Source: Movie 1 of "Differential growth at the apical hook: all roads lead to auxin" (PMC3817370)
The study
The authors review work, mainly in Arabidopsis thaliana, on the apical hook, a bent region in the upper part of the hypocotyl (embryonic stem) of seedlings grown in the dark, and on how hormones and light regulate it.

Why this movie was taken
It illustrates hook development in untreated wild-type (Col-0) plants, starting from seeds. Seeds were sown in regular medium in vertical plates and filmed with a camera under infrared back-light (880 nm); the text implies growth in darkness. There is no fluorescent marker: plants appear dark on a grey background. It is a single view with five seeds in a row at the start, over a grid whose squares have 13 mm sides. No clock is printed. The caption gives one image every 45 min for 121 h, but this does not match the 120 frames in the file, so the exact time per frame is unsure.

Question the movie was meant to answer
How do the shape and angle of the upper hypocotyl change over time as wild-type seedlings germinate and grow?

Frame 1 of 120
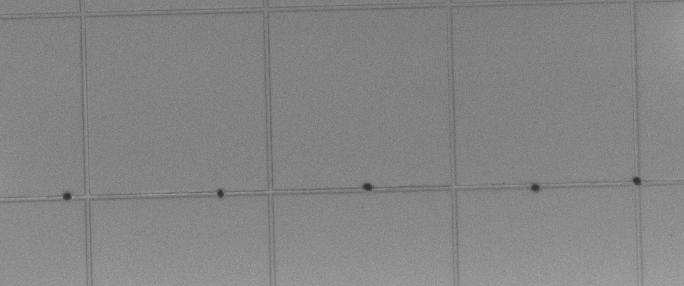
Each Arabidopsis seed holds a complete embryo (two cotyledons, a short hypocotyl and a radicle) packed inside a thin endosperm and a dead seed coat. Germination begins when the embryo takes up water, and gibberellin action overcomes abscisic acid, weakening the endosperm until the radicle pushes through. In darkness, other work shows, the seedling then spends its reserves on hypocotyl elongation and keeps its cotyledons closed. Just below them, auxin accumulates on one side of the hypocotyl and slows cell expansion there, while the opposite side keeps elongating, so the stem bends into a hook. Ethylene and gibberellin support this asymmetry. The hook shields the shoot meristem as the seedling pushes up through soil; it forms, is maintained, then opens. The untreated wild type is filmed here to show that sequence without perturbation; infrared at 880 nm should barely excite phytochrome, so imaging should not itself trigger light-driven opening.

At this point all five embryos are still enclosed: each seed is a compact oval about half a millimetre long, with no radicle protruding and no hypocotyl to bend. Water uptake and metabolic reactivation are probably under way, but a silhouette cannot show them.

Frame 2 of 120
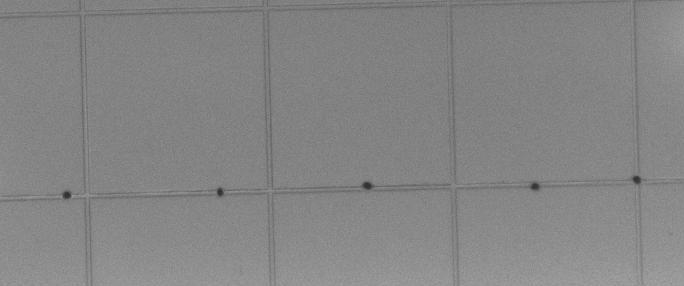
All five embryos remain enclosed: no radicle has broken through any seed coat, and the seed outlines have not measurably changed over this single interval, roughly 45 to 60 minutes. The seeds moved slightly, but the grid moved with them, so this is not growth or swelling.

That lack of change fits the slow step before germination. In Arabidopsis, other work shows that the radicle emerges only after embryo cells in the lower hypocotyl and the transition zone to the radicle begin to expand and the endosperm cap weakens, usually many hours after water uptake and later than rupture of the seed coat. The embryos are probably still in that preparatory phase, restoring respiration and making wall-loosening enzymes, none of which would alter a silhouette. With no hypocotyl exposed, there is still no apical angle to measure.

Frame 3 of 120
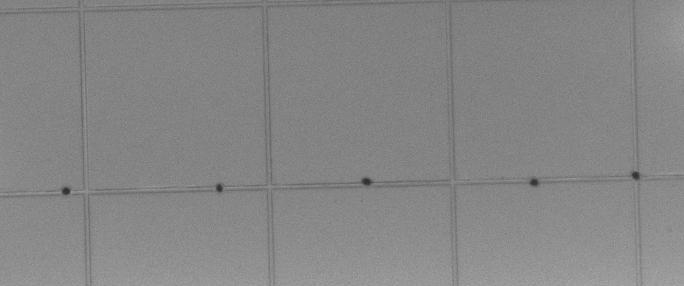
All five embryos are still held inside their coverings, and none has pushed out a radicle. The outlines of the seeds are unchanged, and their shared small displacement matches that of the grid, so the plate or camera moved rather than the plants. No seed shows growth between these frames.

Germination therefore remains in its preparatory phase across the whole row. The radicle can emerge only when the embryo's growth force exceeds the resistance of the endosperm, and probably neither side of that balance has yet shifted enough. At this scale one pixel is about 0.07 mm, so slight swelling or an early split in the seed coat could go undetected; the frames exclude only an obvious protrusion. Hook formation cannot be assessed until a hypocotyl emerges.

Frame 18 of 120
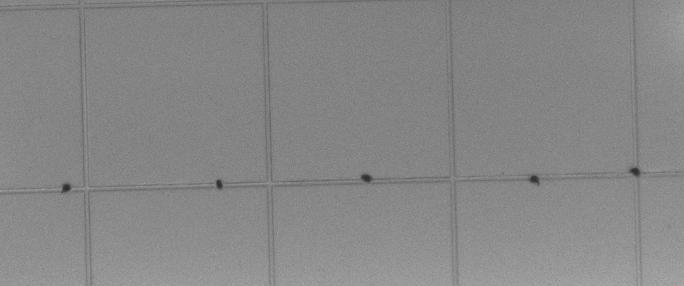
Germination is now becoming visible as at least one embryo breaks out of its coverings. In the fourth seed along the row, the outline first becomes pointed around frame 15, and by frame 18 a thin tip, probably the radicle, extends about 0.2-0.3 mm downward. The first seed has a smaller point on its lower side and the fifth a bulge on its side, probably the same step slightly later. The second looks somewhat longer, which is ambiguous at this resolution, and the third is essentially unchanged.

Outlines changed little until about frame 13, then altered within a few hours. This fits a threshold: embryo growth force finally exceeds the weakened endosperm's resistance. Other work shows that early protrusion comes mainly from cell expansion rather than division. The staggered timing probably reflects seed-to-seed differences in abscisic acid-gibberellin balance. The differing exit directions probably follow how each embryo lies in its seed, before gravity redirects the root. No hypocotyl is distinguishable, so hook angle remains unmeasurable.

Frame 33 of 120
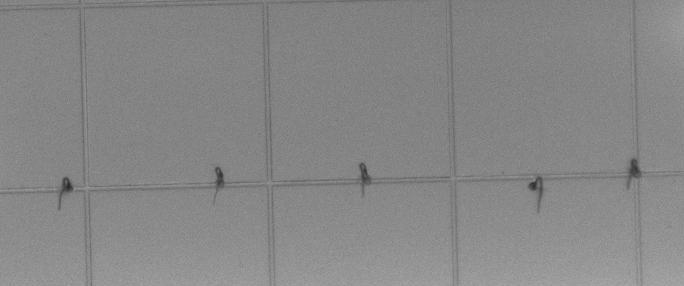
All five seedlings have now germinated and begun hook formation. The fourth embryo's radicle leads and grows obliquely at first, but turns downward by frame 28. This is probably gravitropism, in which statoliths in the root cap redirect auxin to the lower flank and slow elongation there. Over the next five frames, its dark end, cotyledons probably still inside the seed coat, swings below the top of the bend, giving an inverted U. The first seedling arches similarly; in the other three, a narrow loop rises above the seed. From bend to root tip, seedlings now span roughly 2-2.6 mm.

The bend implies faster elongation on its outer side, consistent with auxin-mediated restraint of the inner side, though no auxin is visible here. The embryo's folded posture may also contribute, and the hypocotyl-root boundary is unclear. The fifth seed's earlier bulge was probably not radicle emergence: its outline rounded again, and a tip became clear only around frames 25-28.

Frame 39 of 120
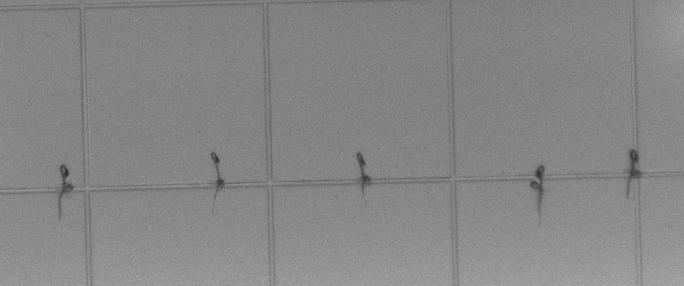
The seedlings are pulling their folded cotyledons out of the seed coats, which stay behind as rounded husks beside the stem base. The second and third separate first, around frames 34-35, then the fifth near 36, the first near 37 and the fourth near 38. The fourth germinated first yet is the last to get free, so radicle emergence does not set the timing of coat release; coat grip or orientation may matter.

Hypocotyl elongation probably supplies the pull, with the root and husk held at the agar: the tops rise about 0.6-1 mm in six intervals, while root tips also advance downward. Dark-grown hypocotyls, other work shows, lengthen by cell expansion rather than division.

The cotyledons still point back down beside the stem after release, so the coat is not needed to hold the bend at this stage. This favours sustained differential growth, though the hook is too small here to measure its angle reliably.

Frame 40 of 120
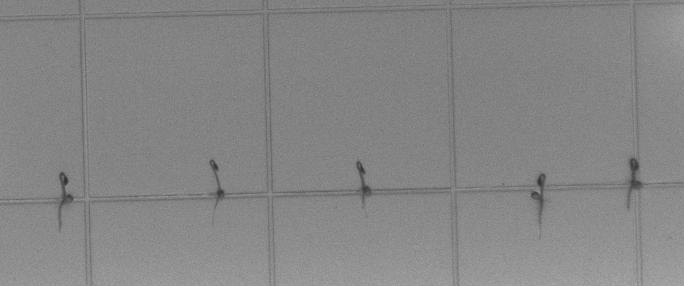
The hypocotyls keep elongating while the hooks stay folded. The whole plate shifted, so the seedlings appear to sink, but measured against their own husks, all five tops rose by roughly 0.15-0.2 mm in this interval. That is similar to, or slightly faster than, the average rate over the previous six intervals. Some root tips may have advanced too, most noticeably the fourth, but by only a pixel or three.

In every seedling the cotyledons still point back toward the base, and no apex has visibly swung open. Elongation and bending are therefore continuing together. Other work shows that etiolated hypocotyl cells elongate in a wave starting near the base, which could lift the hook without unbending it. Alternatively, cells leaving the hook may straighten as their inner sides catch up, while younger cells above them bend. Distinguishing these would require tracking individual cells. At this scale, a change of a few degrees in hook angle would be missed.

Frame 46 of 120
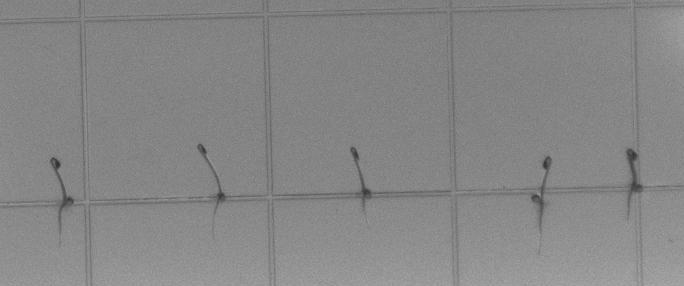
The hypocotyls are now in sustained rapid elongation, carrying closed hooks upward. Relative to their husks, the tops rose about 1.2-1.5 mm in four seedlings and 1 mm in the fifth over six intervals, a fairly steady pace close to that of the preceding step. The roots lengthened more slowly, by about 0.6-0.9 mm, including the third, whose tip is thin and faint. This fits the etiolated programme known from other work, in which phytochrome-interacting factors and gibberellin favour hypocotyl cell expansion.

The cotyledons remain folded back beside the stem in all five, so the inner side of the hook has not visibly caught up. Below it, each hypocotyl increasingly leans away from the side on which its cotyledons and husk lie: the fourth opposite to the others. Because the direction follows hook orientation, a shared gravity response is an unlikely cause. Unequal elongation lower in the stem is probable, although husk contact could contribute. This lean is separate from hook opening, and the hook angle remains hard to measure.

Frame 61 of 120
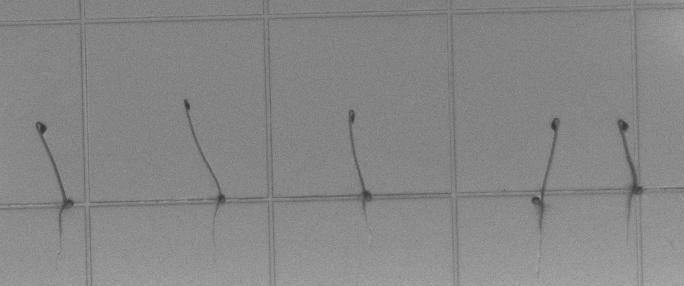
The seedlings appear to be in the hook-maintenance phase: all five hypocotyls elongate strongly while their cotyledons stay folded against the stem. Over 15 intervals, the tops rose about 2.7-3.4 mm above their husks in four seedlings and 2.2 mm in the fifth, at roughly the earlier pace; roots added clearly less. A hook can persist during such growth if cells leaving it straighten as younger cells enter the bend, as other work proposes, so stable shape probably hides continual turnover and sustained auxin asymmetry.

The lower stems still lean, but the upper stems of the second and third swing back toward vertical, from about 30 to 16 degrees and from about 19 to 6 degrees. The third's sideways drift reverses after about frame 56; the fourth also becomes more upright, while the first and fifth keep leaning. This probably reflects negative gravitropism, with faster elongation on the lower flank, although circumnutation is possible. Gravity may therefore correct a lean it did not start, without opening the hook.

The second hook also starts to turn about its stem. Its cotyledons, on the husk side until about frame 54, overlap the stem nearly edge-on by frame 61, so this hook is rotating rather than opening.

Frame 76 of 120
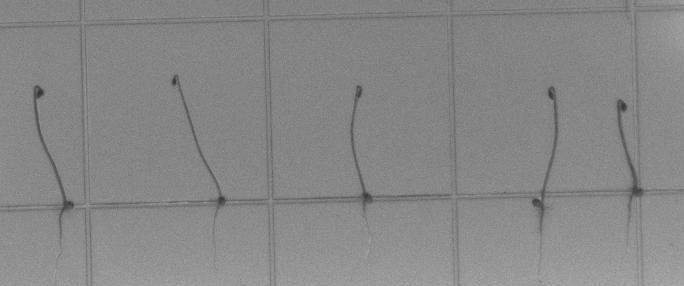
Hook maintenance continues while elongation slows in four of the five seedlings. Measured along the stem, the second to fifth add about 1.5-2.5 mm over these 15 intervals, against 2.3-3.5 mm over the previous 15; the first keeps its pace at about 2.8 mm. Cotyledons remain folded down beside the stem in all five, so no hook has clearly opened.

The lower hypocotyls keep their old curves at fixed heights above the husk, while new length appears above them, as expected if basal cells have nearly stopped expanding and growth is now in the upper stem. The first seedling turns upright after about frame 66, its tilt falling from about 24 to 5 degrees. The third and fourth pass vertical and tilt the other way, toward their cotyledons, so simple gravitropic correction is not enough: overshoot, circumnutation or incomplete straightening of cells leaving the hook could contribute.

The second stops correcting: its upper stem holds a lean of 15-19 degrees, and its top drifts about 0.6 mm further outward. Its hook completes a turn, passing edge-on around frames 61-65 and emerging by frame 67 with the cotyledons on the leaning side, probably because the upper stem twisted.

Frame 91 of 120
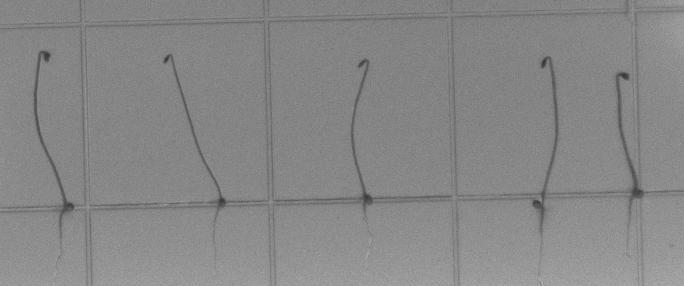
The hooks are beginning to open, most clearly in the fifth seedling, where the cotyledons swing gradually from pointing obliquely down to nearly horizontal, roughly 60 degrees from the stem below. The second and fourth show smaller departures, reaching about 50 and 30 degrees. The first's bend flattens and its cotyledons move away from the stem, though their broad outline gives no reliable angle. Cells on the inner side are probably now elongating faster than those on the outer side, as the auxin asymmetry and ethylene response weaken. Other work shows that opening follows eventually even in prolonged darkness [PMC3935338], so it need not imply a light signal. The cotyledons themselves have not visibly spread apart, so hook opening precedes any sign of cotyledon opening here.

The third hook turns about its stem: it looks edge-on around frames 81-86, then the cotyledons reappear on the opposite side by frame 88. Torsion or circumnutation could do this, and its opening is therefore hard to judge. Twisting could also bias the other angles, but the shared trend favours real opening.

Tops rose another 1.5-2.5 mm above their husks. Elongation shows no further general slowing: the second slows again, whereas the fifth speeds up as its hook opens. The lower stems keep their curves.

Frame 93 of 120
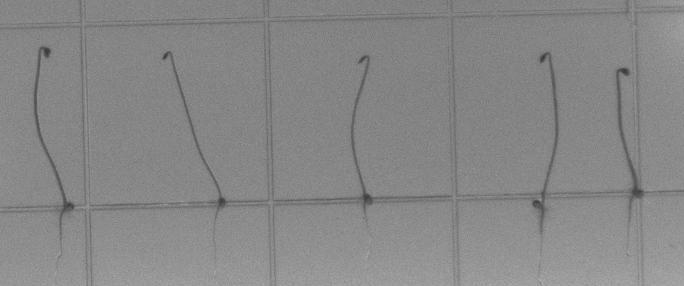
The fourth seedling now gives a clearer sign of hook opening: its cotyledons swing outward by roughly 10 degrees over two intervals, from pointing steeply down to a more oblique position, while its stem tilt barely changes. Cells on the inner side of the hook are probably catching up with those on the outer side, although a slight twist could mimic so small a change. The fifth hook, ahead in opening, holds its near-perpendicular angle, and the other three show no change beyond measurement error. Opening therefore remains gradual and unsynchronised, consistent with each seedling following its own developmental timing.

Elongation continues alongside opening. All five tops rise about 0.2-0.3 mm above their husks, matching the earlier pace, while the lower-stem curves stay at nearly the same height. New length is therefore probably being added mostly by expanding cells in the upper hypocotyl, supporting the earlier inference that basal cells have nearly stopped growing. The cotyledons have not visibly separated.

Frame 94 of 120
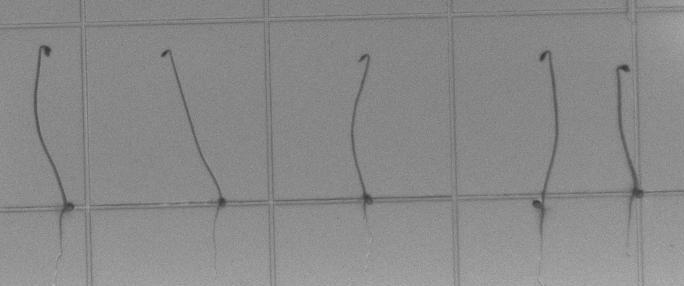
Elongation continues while the second hook shows the largest step: its cotyledons swing outward by roughly 10 degrees in this interval, from steeply down to clearly oblique, while its stem keeps its tilt. The fifth, already the most open, probably opens a little more, its cotyledon axis shifting a few degrees closer to level. That pattern is expected if inner-side cells in the hook are still elongating faster than outer-side cells, but single-interval readings fluctuate by about 5 degrees, and slight twisting could add to them.

The fourth hook rises with its cotyledons at nearly the same angle, so its recent outward swing has not reversed, which modestly supports real opening. The first and third hooks show no change I can separate from measurement error.

Most tops rise by about 0.1 mm relative to their husks, with the fifth perhaps nearer 0.2 mm, while the lower stem curves stay put. Growth therefore probably remains concentrated in the upper hypocotyl, and no cotyledon pair has visibly separated.

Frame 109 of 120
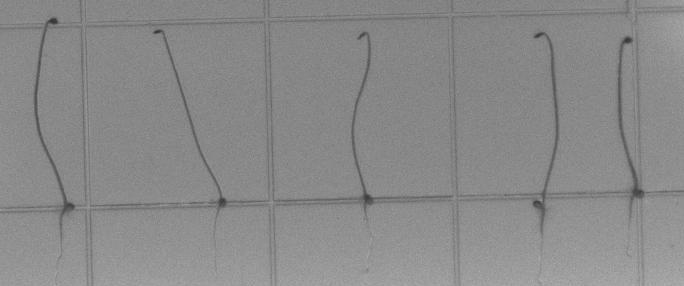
Hook opening has become the shared trend. In the fourth seedling the cotyledons stay steeply oblique until about frame 100, then lift to about 25 degrees below horizontal as the tight bend relaxes into a broad arc. The second's rise earlier, mostly by frame 97, and end 10-15 degrees below level; the first's make the largest swing, reaching level. Inner-side cells are therefore probably expanding faster than their outer-side counterparts.

The fifth shows the same broadening: its cotyledons now sit slightly above the bend, roughly 105-110 degrees from the stem below, and its upper stem curves toward them. The third lags. Its cotyledons keep pointing obliquely down, but the stem below turns toward them by about 15 degrees, so relative to the stem this hook has opened from roughly 30 to 50 degrees. Curvature spread over a longer stretch suggests that cells leave the hook before fully straightening, although gravitropism or circumnutation could add to it.

Tops gained about 1.3-2 mm above the husks, slightly less than over frames 76-91, and lower curves stayed fixed, so opening accompanies continued upper-hypocotyl elongation. No cotyledon pair has clearly separated, consistent with a still-etiolated programme.

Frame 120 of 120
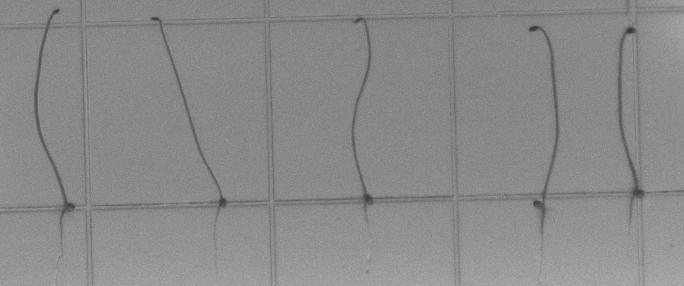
Hook opening continues as elongation slows. The tops gained only about 0.5-1.1 mm above the husks over these 11 intervals, below the previous pace in most seedlings, so expansion in the upper hypocotyl is probably declining, perhaps as seed reserves run down or cells approach their final length.

The third seedling, previously lagging, gains most steadily: its cotyledons lift by 15-20 degrees, still pointing slightly down, while its upper stem leans further toward them, so relative to the stem the hook opens from about 50 to 75 degrees. The fourth also opens as its upper stem arcs over, from about 70 to 90-110 degrees. The second gains about 15 degrees, and the fifth barely changes.

The first goes furthest, ending with its cotyledons above horizontal, but unevenly: they dip around frames 110-111 and 115, and point almost straight up near 118 before tilting back. Their outline alternates between broad and narrow during these swings, as expected if the hook rotates about the stem. The fourth's cotyledons also rise and dip. Opening by inner-side growth cannot alone explain such reversals; circumnutation or twisting is probably superimposed, so the angle in any single frame is unreliable.

At the end, no hook is fully straight and no cotyledon pair has visibly separated. Opening is therefore incomplete, and its timing differs between seedlings of the same genotype, while the fixed lower curves still record earlier growth.

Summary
Arabidopsis seedlings in the dark elongate the hypocotyl by cell expansion. Slower growth on one side below the cotyledons makes a hook, which other work attributes to auxin asymmetry supported by ethylene and gibberellin. At 45-60 min per frame, the embryos stayed enclosed until about frame 13 (9-13 h). Radicles then emerged unevenly, and by frame 33 (24-33 h) all five seedlings had germinated and were bent. Cotyledons left the seed coats around frames 34-38 (25-38 h), still folded. Hypocotyls then elongated quickly while the hooks stayed closed through about frame 76 (56-76 h), probably with cells continually passing through the bend. Opening was evident by frame 91 (68-91 h) and involved all five by frame 120 (89-120 h), probably because inner-side cells caught up. Most seedlings slowed after frame 61 and again near the end, with tops about 12-14 mm above the husks. The lower curves kept their shape at fixed heights, so new length was added in the upper hypocotyl. Cotyledon pairs never visibly separated.

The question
The movie answers this partly. The upper hypocotyl is folded over by frame 33, although the embryo's own folded posture may contribute. The cotyledons point back down the stem through frame 76. By frame 91 they stand roughly 60 degrees from the stem in the fifth seedling, 50 in the second and 30 in the third and fourth; by frame 120 roughly 75 in the third, 90-110 in the second, fourth and fifth, and more in the first, where 0 is fully folded and 180 straight. The sequence agrees with other work, in which formation lasts about 26 h after germination, closure another 25 h, and opening occurs by 90-120 h even in darkness [PMC3935338]. Precise angles are not recoverable early, when hooks span few pixels, or whenever stems twist relative to the camera. Formation and maintenance cannot be cleanly separated, full straightening is not reached, and the cellular cause is not shown.

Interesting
The fifth seedling was among the last to show a clear radicle and stayed shortest, yet its hook opened most clearly first. Opening may not follow time since germination or stem length. Confidence is low to moderate with five plants; test with many seedlings, two camera views and an auxin reporter.

The young hypocotyls leaned away from their cotyledons and husk, with the fourth opposite to the others. Hook asymmetry may extend lower in the stem, or the husk may push. The pattern is fairly clear, the cause is not; remove coats, vary seed orientation and compare agravitropic mutants.

The second hook changed sides around frames 58-67, the third around frames 81-88, and the first's cotyledons rose and dipped repeatedly after frame 109 while their outline alternated between broad and narrow. Torsion or circumnutation may accompany maintenance and opening. I am confident of the movements but not of the mechanism; three-dimensional imaging with surface marks and twisting or circumnutation mutants would distinguish these.

